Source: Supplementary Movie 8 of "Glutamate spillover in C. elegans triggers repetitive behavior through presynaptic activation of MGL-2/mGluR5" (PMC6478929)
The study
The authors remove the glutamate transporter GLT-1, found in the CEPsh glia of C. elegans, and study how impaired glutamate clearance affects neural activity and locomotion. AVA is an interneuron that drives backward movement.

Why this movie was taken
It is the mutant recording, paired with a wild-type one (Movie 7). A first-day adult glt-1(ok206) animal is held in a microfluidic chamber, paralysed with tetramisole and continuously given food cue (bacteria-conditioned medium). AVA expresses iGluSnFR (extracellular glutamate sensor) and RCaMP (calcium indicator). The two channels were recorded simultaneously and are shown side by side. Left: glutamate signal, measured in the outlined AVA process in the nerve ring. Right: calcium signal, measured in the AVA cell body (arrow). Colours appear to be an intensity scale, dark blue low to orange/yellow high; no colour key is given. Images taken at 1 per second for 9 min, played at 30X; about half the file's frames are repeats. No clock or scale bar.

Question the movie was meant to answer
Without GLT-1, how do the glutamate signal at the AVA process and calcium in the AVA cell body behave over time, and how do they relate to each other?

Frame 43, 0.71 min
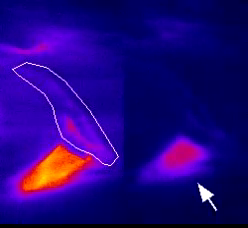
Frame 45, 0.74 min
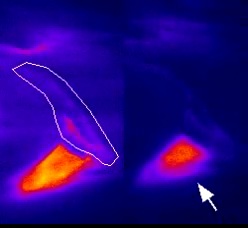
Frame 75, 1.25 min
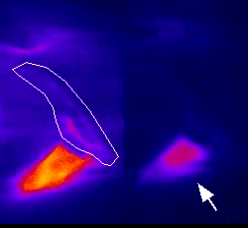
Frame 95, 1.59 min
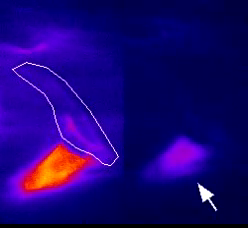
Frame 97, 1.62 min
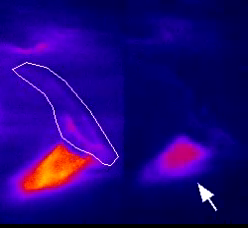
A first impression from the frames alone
Off periods are far more regular than on periods. From the notes: eleven of thirteen gaps last 9-12 s, while on states last about 16 to 40 s. The gap after the 37 s state is as short as most, so gap length does not simply scale with the preceding activity. Inference: a recovery process with a fixed time course, such as relief of glutamate autoinhibition through presynaptic metabotropic receptors, vesicle refilling, or recovery of AVA channels, may set the earliest restart, while network input sets when a state ends.

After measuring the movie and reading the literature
Worm neuron's pauses: regularity claim unproven
In one mutant worm that clears the signal chemical glutamate poorly, 11 of 13 pauses of a reversal neuron last 9-14 seconds, but two longer pauses and a final one of at least 44 seconds mean the pauses cannot be shown to be more regular than the active periods.

The claim fails the test it most needs. Gap spread is not significantly below on-state spread in this animal, and the mechanism tests and many-animal pooling could not be run.

What is seen, in one glt-1 animal: AVA switches between 14 long active states and 13 closed silent gaps, and glutamate at its process falls and rises with it. From fall onset to rise onset 9 of 13 gaps last 9-12.5 s and 11 of 13 last 9-14.5 s, against on states of 14-40 s. So the cluster is real.

'Far more regular' is not shown. Gap CV is 0.36, 0.37 and 0.39 (calcium slope, half-height, glutamate) against 0.35, 0.33 and 0.34 for on states; p = 0.31, 0.49, 0.66. The finding also stops before a final off state of at least 44 s, which raises gap CV to at least 0.61. Some measures lean toward the claim: deleting the 27 s gap gives gap CV 0.18-0.22 (p = 0.04-0.19, chosen post hoc), and local variation is lower for gaps (0.27 v 0.42, p = 0.23). A modest difference is therefore not excluded. The short gap after a 37 s state is offset by a 17 s gap after the 40 s state; no scaling is shown, nor ruled out with 13 points.

Other animals are mixed. Wild-type Movie 7 (1 of 1 opened) has 1-5 s glutamate dips, relatively more variable than its on periods. The glt-1 animal in Fig. 4b, hand-read, has 13 late gaps that lengthen from about 5 to 15 s (rho 0.80), CV 0.35 v 0.34 for late on states. Including its two early long on states gives on CV 0.70 v gap CV 0.34-0.40, which favours the claim, but the log-spread test gives p = 0.48-0.69.

Mechanism is untested by the movie. Glutamate gap durations match calcium, so slow RCaMP decay is not the timer, and the pause lies at or upstream of glutamate release (inference). Relief of mGluR autoinhibition conflicts with the genetics: mgl-2 loss suppresses the oscillations, mgl-1 or mgl-3 loss does not. The authors propose excitatory MGL-2/Gq feedback with a slow delay before re-release.

The nearest paper is the source itself; only the gap v on-state spread comparison is left as new. In moving wild type, forward runs are reported as exponential and more heterogeneous than reversals. Supplementary Fig. 5, which shows this experiment in all animals, would not open; its traces, pooled with censoring, would settle the question.

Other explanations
(1) Minimum recovery time in the presynaptic network plus occasional failure to restart, about 20%. For: 11 of 13 gaps at 9-14.5 s, no glutamate gap under 7 s, trimmed CV and CV2 lower for gaps. Against: no significant test untrimmed; gaps near 5 s in the Fig. 4b animal and 1-5 s in wild type, so any floor differs between animals.
(2) Relief of glutamate autoinhibition through inhibitory presynaptic mGluRs, about 2%. Against: loss of mgl-1 or mgl-3 does not suppress the oscillations and mgl-2 is required for them.
(3) Excitatory MGL-2/Gq delay before re-release (authors' model) as the cause of typical gap length, about 35%, overlapping with the best explanation and with (1). For: mgl-2 and egl-30 genetics, slow mGluR kinetics; egl-30 gain of function alone is reported to give comparable oscillations. Against: no experiment seen isolates gap timing from the on phase.
(4) Vesicle refilling or AVA channel recovery, about 5% each. Depletion predicts longer gaps after longer states: rho 0.09-0.37, n.s., neither shown nor excluded. AVA-channel recovery alone does not explain low glutamate in the gap.
(5) Indicator artefact, under 5%: glutamate durations agree with calcium.

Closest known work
PMC6478929 (source; opened): the nearest. Same movie and oscillation, and a slow MGL-2 delay before re-release is proposed. What is left as new: only the comparison of gap and on-state spread, which is not significant here.
PMC8570696 (opened, passages): in moving wild-type worms forward runs are exponentially distributed and heterogeneous compared with reversals; RIM gap junctions lengthen forward runs. Same circuit, opposite ordering to the claim; differs in genotype and condition.
PMC4798983 (opened, passages): stochastic command-neuron model with exponential forward and reverse dwell times; moving wild type, no glt-1.
PMC6624016 (opened, passages): dwell times from whole-brain recordings; backing bouts defined as backing episodes separated by forward states of at most 10 s. No glutamate recording, no glt-1.

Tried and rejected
Three gap definitions: CV 0.36-0.39, none lower than on-state CV. Trimming long values: borderline p, post hoc, not relied on. Local variation CV2 and successive-interval tests: gaps lower in both glt-1 animals, p = 0.23-0.37. Gap v previous on, next on and order: n.s. in this animal. RCaMP decay as the timer: not favoured, glutamate agrees. Repeated or spliced frames: none found. Supplementary figure images: would not open. Seven searches is corrected to six: none returned a comparison of AVA on and off variability in glt-1 animals, which is weak evidence of absence. Correction to my first draft: 9, not 10, of 13 slope gaps are 9-12.5 s, and Fig. 4b's two early on states had been left out of the comparison.

